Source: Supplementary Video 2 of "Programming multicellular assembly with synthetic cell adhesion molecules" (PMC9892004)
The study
The authors build synthetic adhesion molecules (synCAMs) by fusing an extracellular binding domain, such as GFP or an anti-GFP nanobody, to the transmembrane and intracellular part of a native adhesion molecule (here E-cadherin or ICAM-1). They express them in L929 mouse fibroblasts, which have low adhesion of their own, and test what they do to cell-cell contacts.

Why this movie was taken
It tests mixtures of three cell types, A (green, GFP), B (orange, mCherry) and C (blue, BFP according to the methods). Left panel, linear bridging design: A carries GFP, B carries anti-GFP and mCherry, C carries anti-mCherry. Right panel, cyclic design: A carries GFP and anti-MBP, B anti-GFP and mCherry, C anti-mCherry and MBP (maltose-binding protein). Arrows in the diagrams mark designed binding pairs. The related experiments used ultra-low-attachment round-bottom wells, ×20 confocal microscopy and maximum projections; the same is likely here. The methods list a CD19 pair for B-C bridging, unlike the movie label. No clock or scale bar is visible; frame interval and duration are not given.

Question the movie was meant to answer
How do the three cell types arrange themselves over time under each binding design, and which types touch which?

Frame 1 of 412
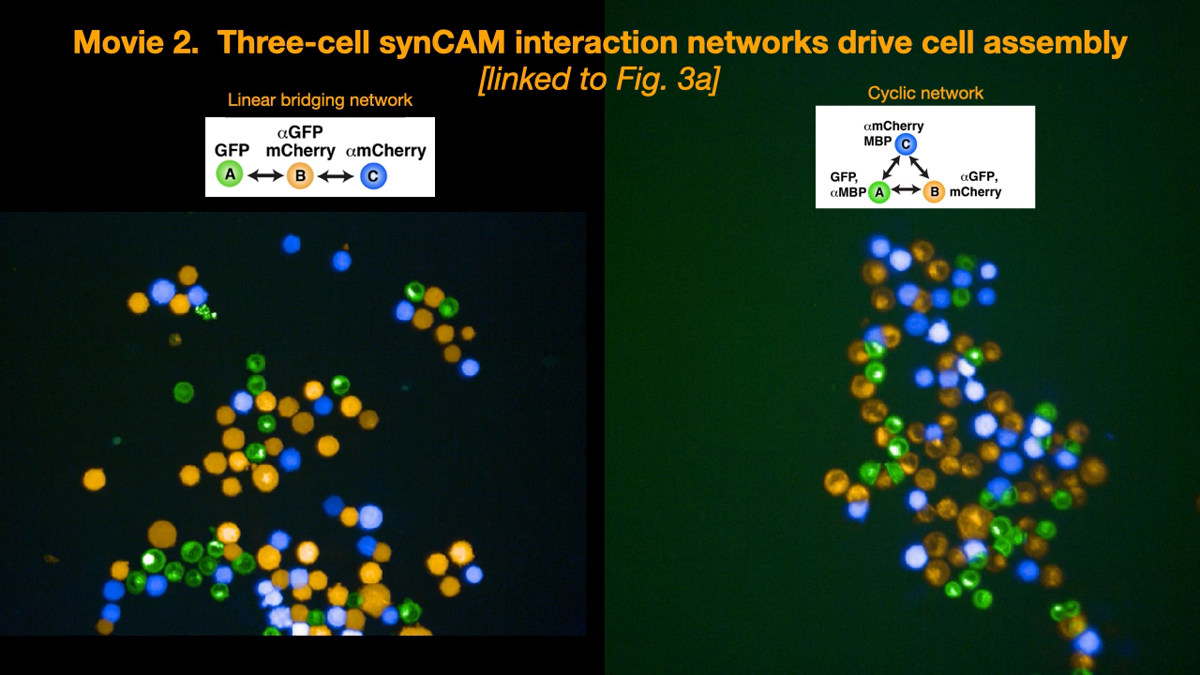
These are L929 fibroblasts, which adhere weakly on their own, so the synCAMs should decide who sticks to whom. Each synCAM joins an outside binder to the transmembrane and intracellular part of a native adhesion molecule. Binding between partners should hold two membranes together, while the intracellular part can link the contact to the actin cortex and help it widen. In the linear design B is the only bridge, binding A through anti-GFP and C through its mCherry, with no A-C pair. The cyclic design adds MBP/anti-MBP, so A and C can bind directly. No type is designed to bind itself. The movie asks whether these rules set which cells become neighbours.

At the start, both mixtures are still mostly individual round cells with gaps between many of them, and B cells are about half of those in view. The linear cells lie in scattered small groups with little flattening. Their neighbour pairs occur about as often as random placement would give, and several A cells sit together without a designed A-A bond, so settling probably explains who lies beside whom. The cyclic cells are gathered in one loose, elongated patch, and a few already have broad contacts: two A cells beside one B are cut to wedges with straight faces, and some C cells press flat against A or B. Binding there has probably begun before the first image. GFP marks the rim of many A cells, consistent with surface display, with bright internal spots that may be synCAM in the secretory or endocytic pathway.

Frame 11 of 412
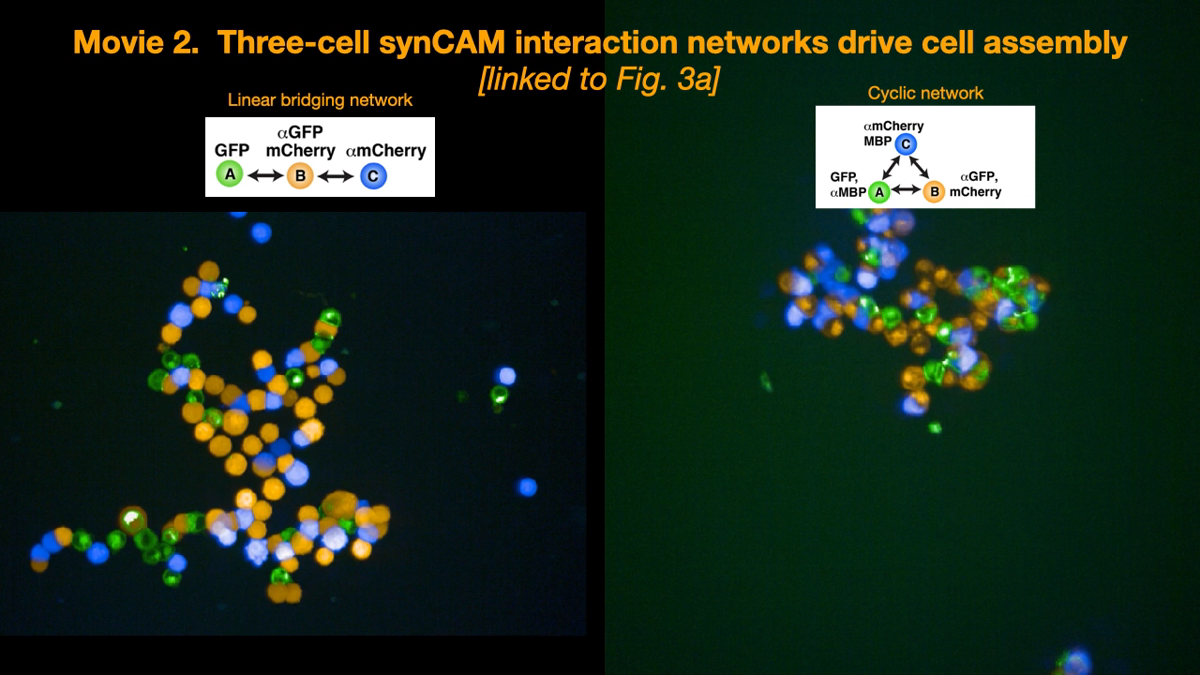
Cells in both mixtures are now being captured into connected aggregates, probably as chance contacts become held by nanobody-antigen pairs. The rearrangement appears as one abrupt step, so individual encounters can't be followed.

In the linear mixture, scattered groups have joined into a branched network, often only one to three cells wide. A and B cells stack in one arm with flattened faces, and many C cells abut B, as the bridging design predicts. Like neighbours persist, including B beside B and several A cells together. The open shape suggests cells stuck where they met, before sorting or compaction. A few C cells and one A-C pair remain apart.

The cyclic cells have drawn into a denser, partly overlapping cluster, consistent with every unlike encounter being potentially adhesive. GFP is brighter in patches among crowded A cells, perhaps synCAM gathering at contacts, though projected overlap could add to this. Settling or fluid flow probably helped bring cells together in both wells, so the difference in compactness cannot yet be credited to binding alone.

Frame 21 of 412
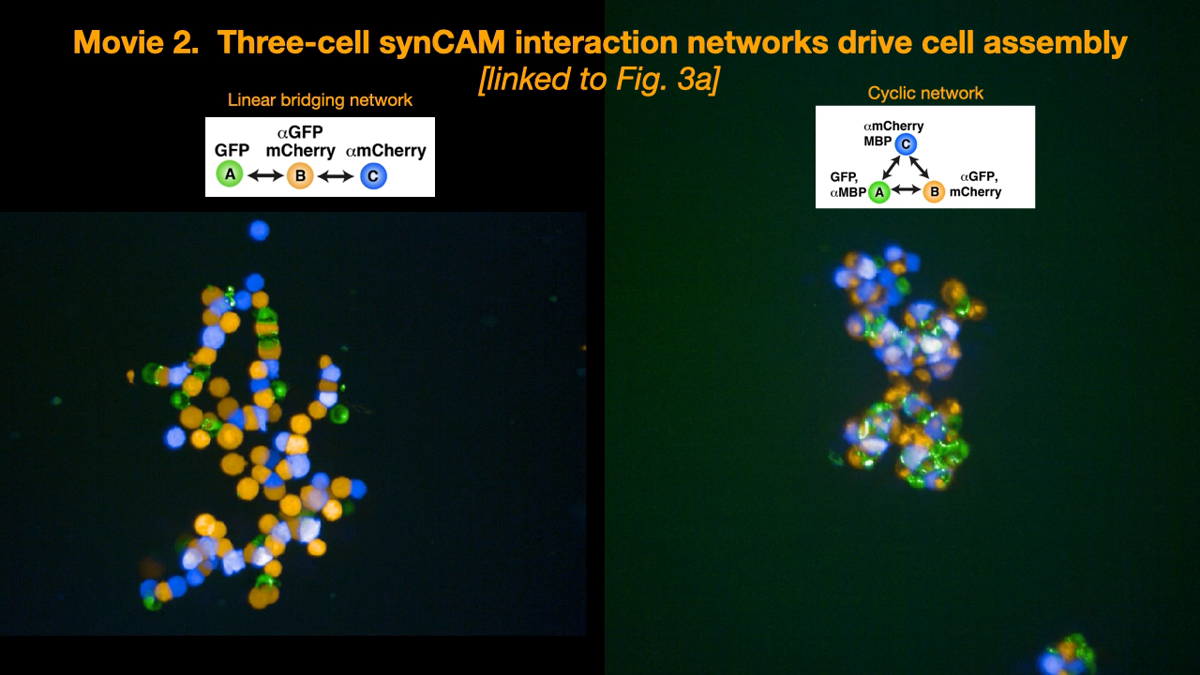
The designed bonds are now reshaping contacts, so binding, more than chance settling, is beginning to set the neighbours. In the linear mixture, unlike partners press into broad, flat interfaces: A and B alternate in one stack, and a B cell is squeezed into a disc between two C cells. B cells beside other B cells mostly stay round with gaps, as expected without a B-B pair. Probably bound synCAMs spread along partner contacts while their intracellular tails engage actin, lowering tension there. The string of neighbouring A cells in the lower arm is gone from view, consistent with weak A-A contacts giving way, though handling or drift could also have removed them. Some C-C neighbours persist.

The cyclic cells have compacted into two dense, mixed lobes joined by a narrow neck, with bright GFP patches where A cells crowd others. Three permitted pairings probably let contacts close in many directions, whereas the linear network stays open and branched. Overlap in the projection hides individual A-C contacts.

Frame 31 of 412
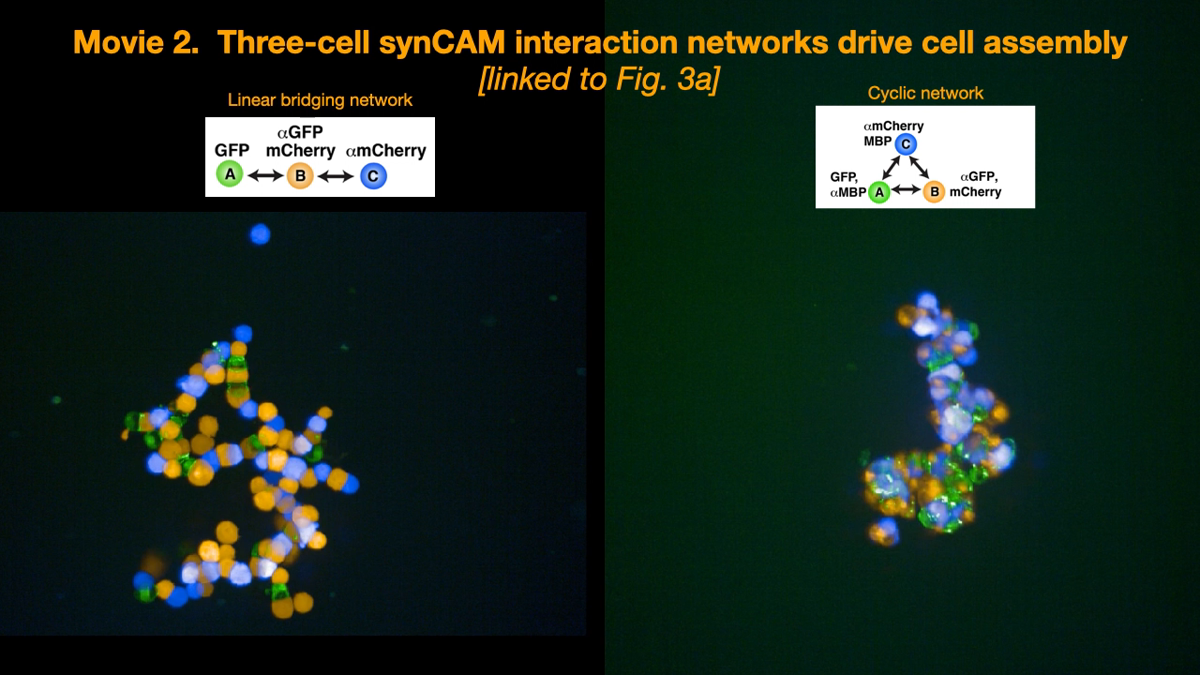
Both aggregates are pulling in and refolding without coming apart, so their contacts now hold well enough for whole arms to move together. Contraction of the cortex, pulling through bound synCAMs, is a likely cause, but flow in the well could do the same. In the linear mixture the large upper loop has shortened and its arms have drawn closer, yet the network stays branched and thin. Where A meets B, GFP lies in straight bands along the flattened faces, most clearly in the upper A-B stack, as expected if anti-GFP on B traps GFP at the interface. B cells touching only other B cells remain round, and one C cell is still isolated, with no B within reach.

The cyclic lobes have joined more broadly, the upper one drawn out as a column over a dense, mixed base. GFP outlines some C cells, suggesting direct A-C contact through MBP, although overlap could mimic this. A small B-C group sits just outside. The separate cluster seen earlier is gone from its place; it may have merged or drifted away.

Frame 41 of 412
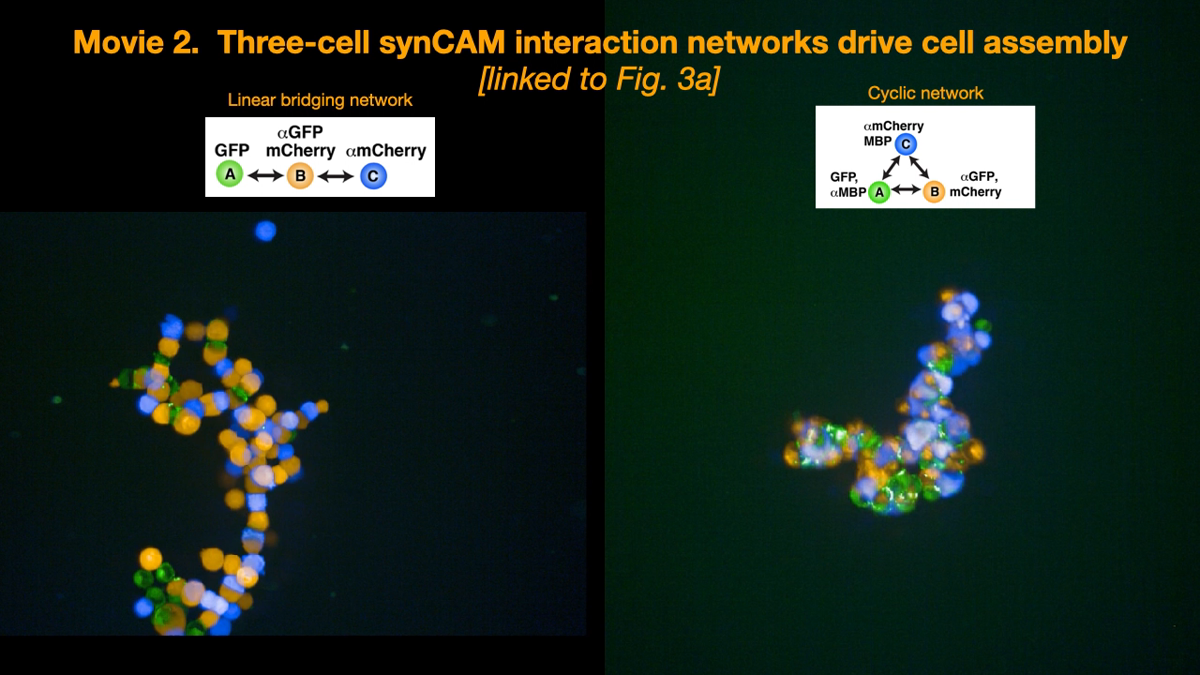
The contacts now hold while the aggregates bend and fold around them. In the linear mixture the middle has gathered into a tighter knot, joined to the lower arm by a chain about one cell wide. B and C cells largely alternate along it, and one C cell is squared off between two B cells, so mCherry/anti-mCherry bonds probably bear load there. The A-B stack in the upper loop keeps its flattened faces as the loop changes shape.

Several A cells now lie beside the lower arm, round and barely flattened against each other, as expected without an A-A pair. They may be the A string missing since frame 21, so that loss fits drift better than failing contacts. The isolated C cell still has no partner.

The cyclic aggregate has opened into an L, with a mixed side arm extending from its base, so it is not compacting steadily. It remains cohesive and intermixed, with GFP brightest along the base and side arm; rotation or flow may explain much of the new outline.

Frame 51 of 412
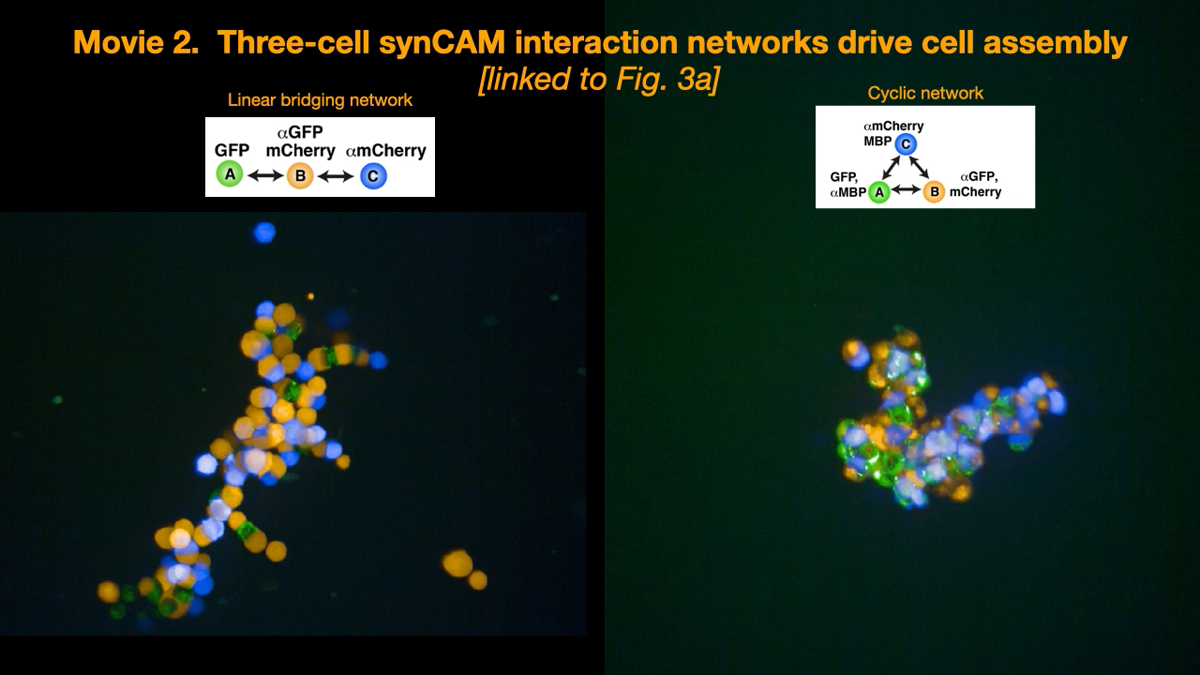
In the linear mixture the network is refolding by opening at a weak point while most bonds hold. One side of the upper loop now projects as a free arm with the same cell order as before, C-B-B-A-B-C. The loop therefore probably opened where its terminal C met a B cell, so even a designed contact may yield when small or strained. The remaining cells have gathered into a thicker, still mixed column.

In the arm and in a new B-A-B-B side branch, A cells are squeezed flat between B cells, as anti-GFP/GFP binding predicts. B cells touching only B stay round, including two that have appeared away from the network, probably carried in by flow. The lone C cell remains unpaired.

The cyclic aggregate has turned while largely keeping its two-armed shape and GFP-rich corner, as if its contacts move as one cohesive body. A cells border C cells in the shorter arm, compatible with MBP bonds, though overlap remains possible.

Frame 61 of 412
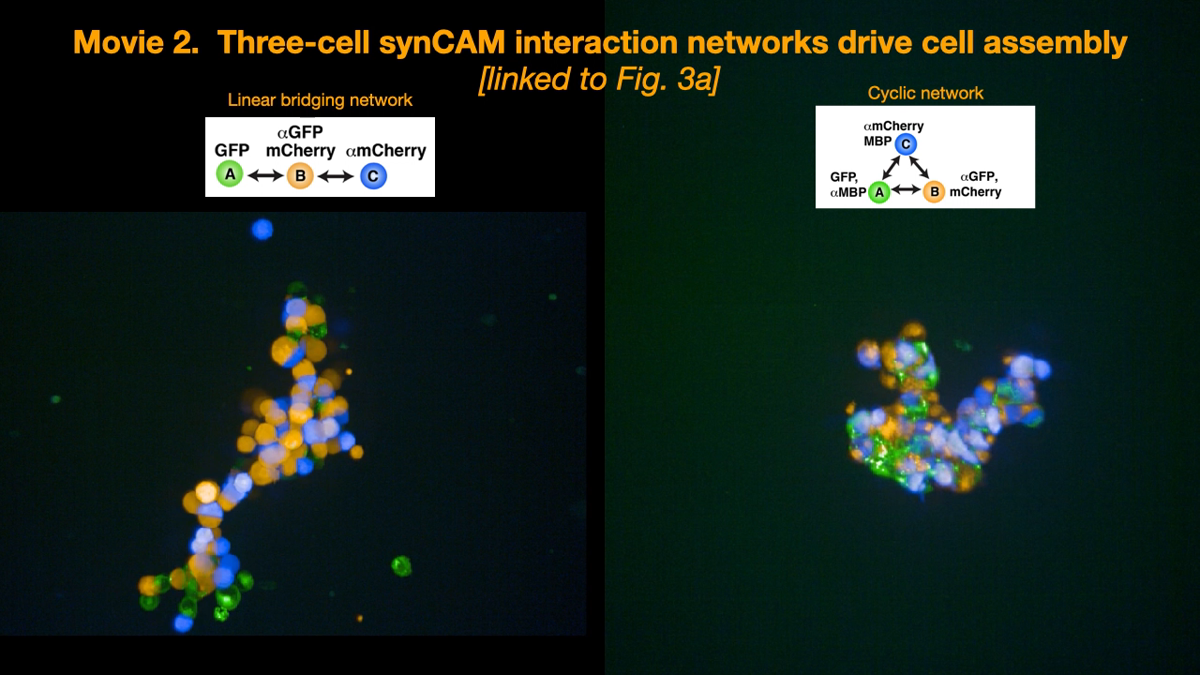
In the linear mixture, the aggregate is drawing its loose branches in while its narrow links hold. The C-B-B-A-B-C arm and the B-A-B-B branch no longer project. The middle has become a broader B-C cluster with out-of-focus cells at its edge, so the branches probably folded onto it or out of plane, though detachment can't be excluded. Upper and lower groups stay tethered by slim B-C chains, where C cells keep flat faces against B.

At the lower end, several A cells now hang around a B-rich core as round, mostly terminal cells. This fits the design: A can bind only B, so it caps the structure unless it reaches a second B. A single A cell has come into view away from the aggregate, perhaps shed from it or carried in by flow. The isolated C cell is still unpaired, and the two stray B cells have left view.

The cyclic aggregate has bent from an L toward a U, its longer arm shortening and lifting. It stays in one piece, with GFP brightest along the base, as expected if many unlike contacts share the load.

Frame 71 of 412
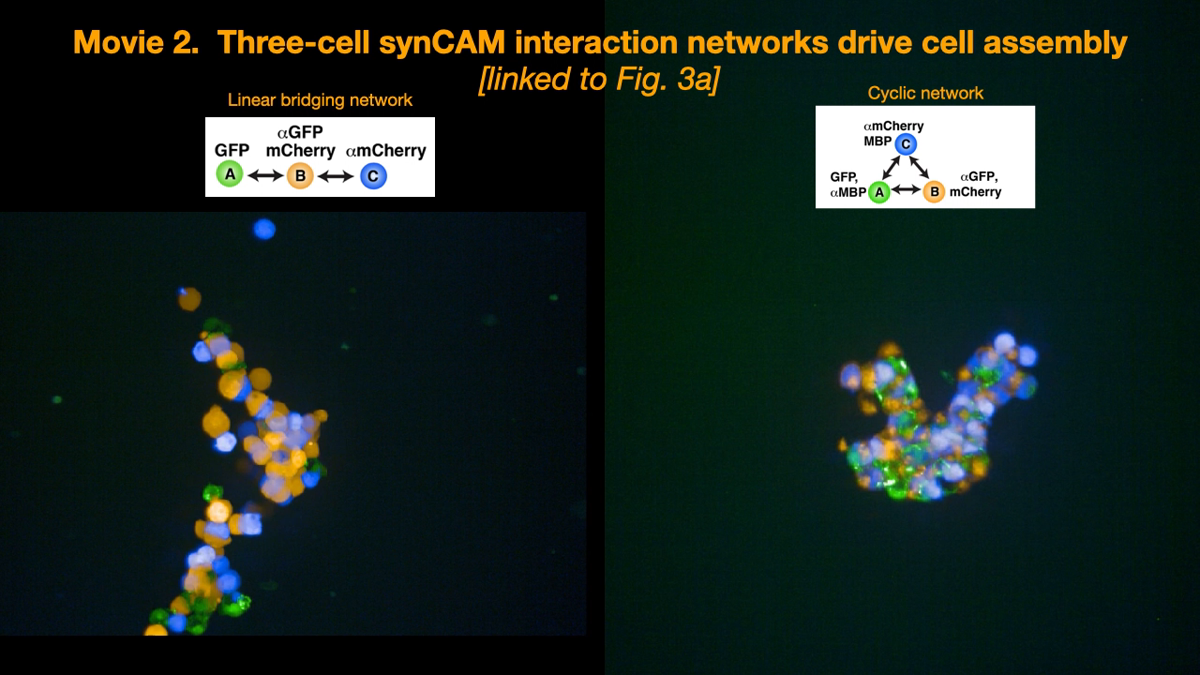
In the linear mixture, the slim B-C tether seems to have parted where the middle cluster met the lower group, although a dim, out-of-focus cell in the gap could still link them. The B-C pair left on the lower side keeps its broad, flat interface, so the break probably fell at a weaker neighbouring contact. Bending or flow may have loaded that single-cell link, which had no parallel bonds to share the strain. The upper column has swung over while largely keeping its cell order.

An A cell now caps the bright B cell at the break. It could be the lone A, which has left its old place, captured by anti-GFP, but the move itself isn't visible. A B-C pair beside the middle cluster and a B cell near the top are newly in view; the isolated C remains unpaired.

The cyclic aggregate has narrowed its U but stays whole and intermixed. Its GFP patches are more scattered, perhaps from contact turnover or simply rotation. Its thicker arms probably spread strain across several contacts.

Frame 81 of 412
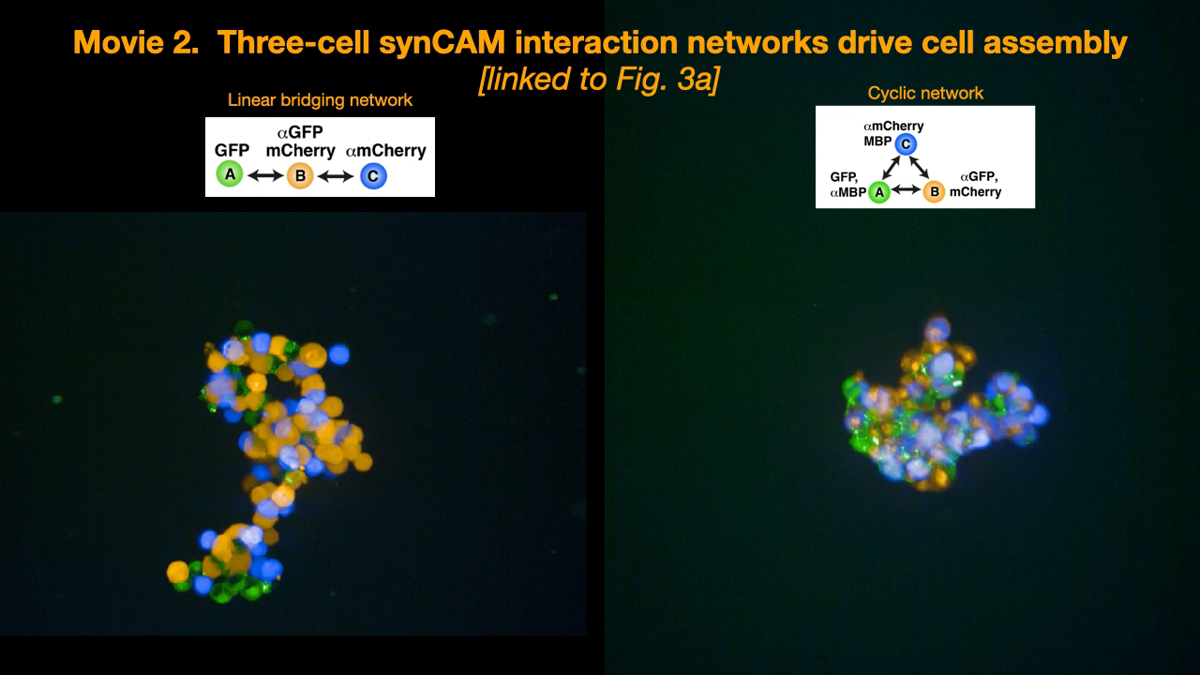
In the linear mixture the aggregate is reconnecting and gaining cells. The lower group is again joined to the middle cluster, and the bright B cell at the earlier break now sits against it. A small GFP-bright A cell lies at this junction, perhaps the one that capped that B, so it may now bridge two B cells through anti-GFP. Alternatively, the dim cell in the gap held throughout, making frame 71's break only apparent.

The upper column has been replaced by a ring of mixed cells around an open hole, with many more A cells than before, so another fragment probably docked or folded back into view. Multiple exposed B and C faces would make such docking easy. A C cell, possibly the long-isolated one, now lies beside a B but remains round. The lower A cells still line the outside of a B-rich core.

The cyclic U has partly closed into a broader, shorter-armed mass, still intermixed, as expected if contacts can form between any unlike cells, though rotation contributes.

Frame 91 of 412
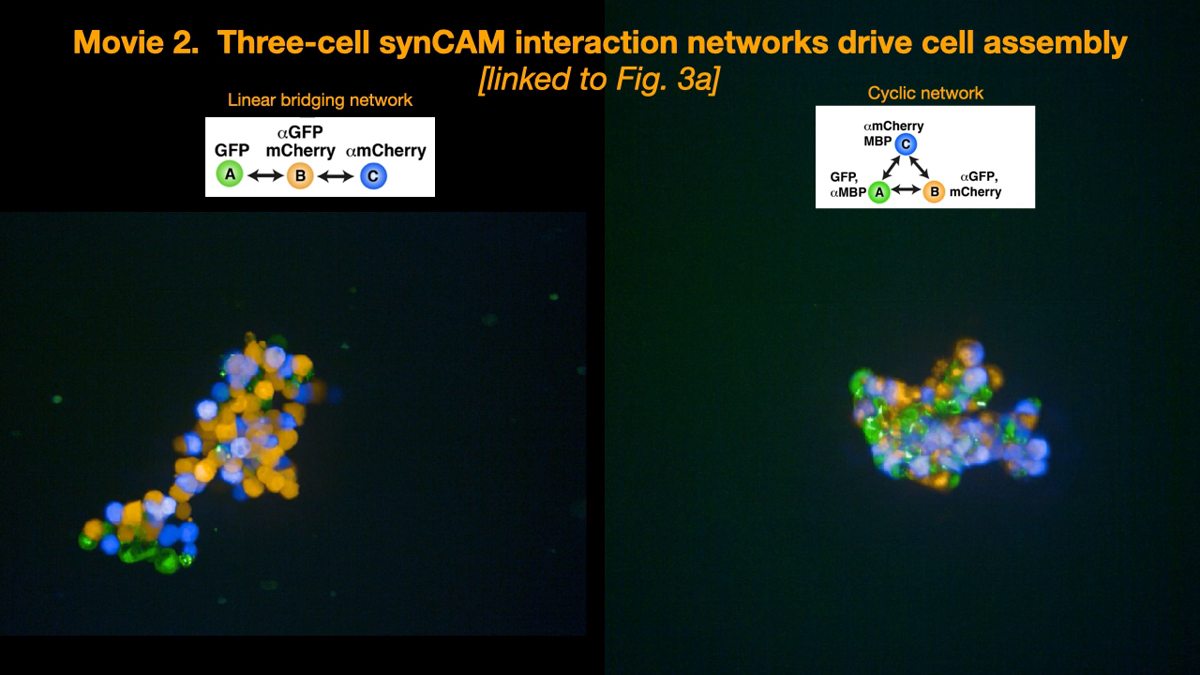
In the linear mixture, the aggregate is compacting by folding its upper ring onto the middle cluster, so cells that met only their chain neighbours can now form parallel contacts. The ring's hole has shrunk to a small gap at one side, and B and C cells are packed around it. Cortical tension acting through B-C and A-B bonds probably helps draw it in, though tilting could also narrow the hole.

The lower group has swung outward yet stays joined through the same bright B, C and B cells, with the GFP-bright A still beside that B. This suggests the reconnection is a real, load-bearing link rather than overlap. The C that had just reached a B near the top has apparently moved out of focus with it, consistent with mCherry capture. Lower A cells remain outside the B core, with visible gaps near the round C cells.

The cyclic aggregate has narrowed its cleft as the upper arm leaned toward the side arm; it remains whole and intermixed, with rotation a possible contributor.

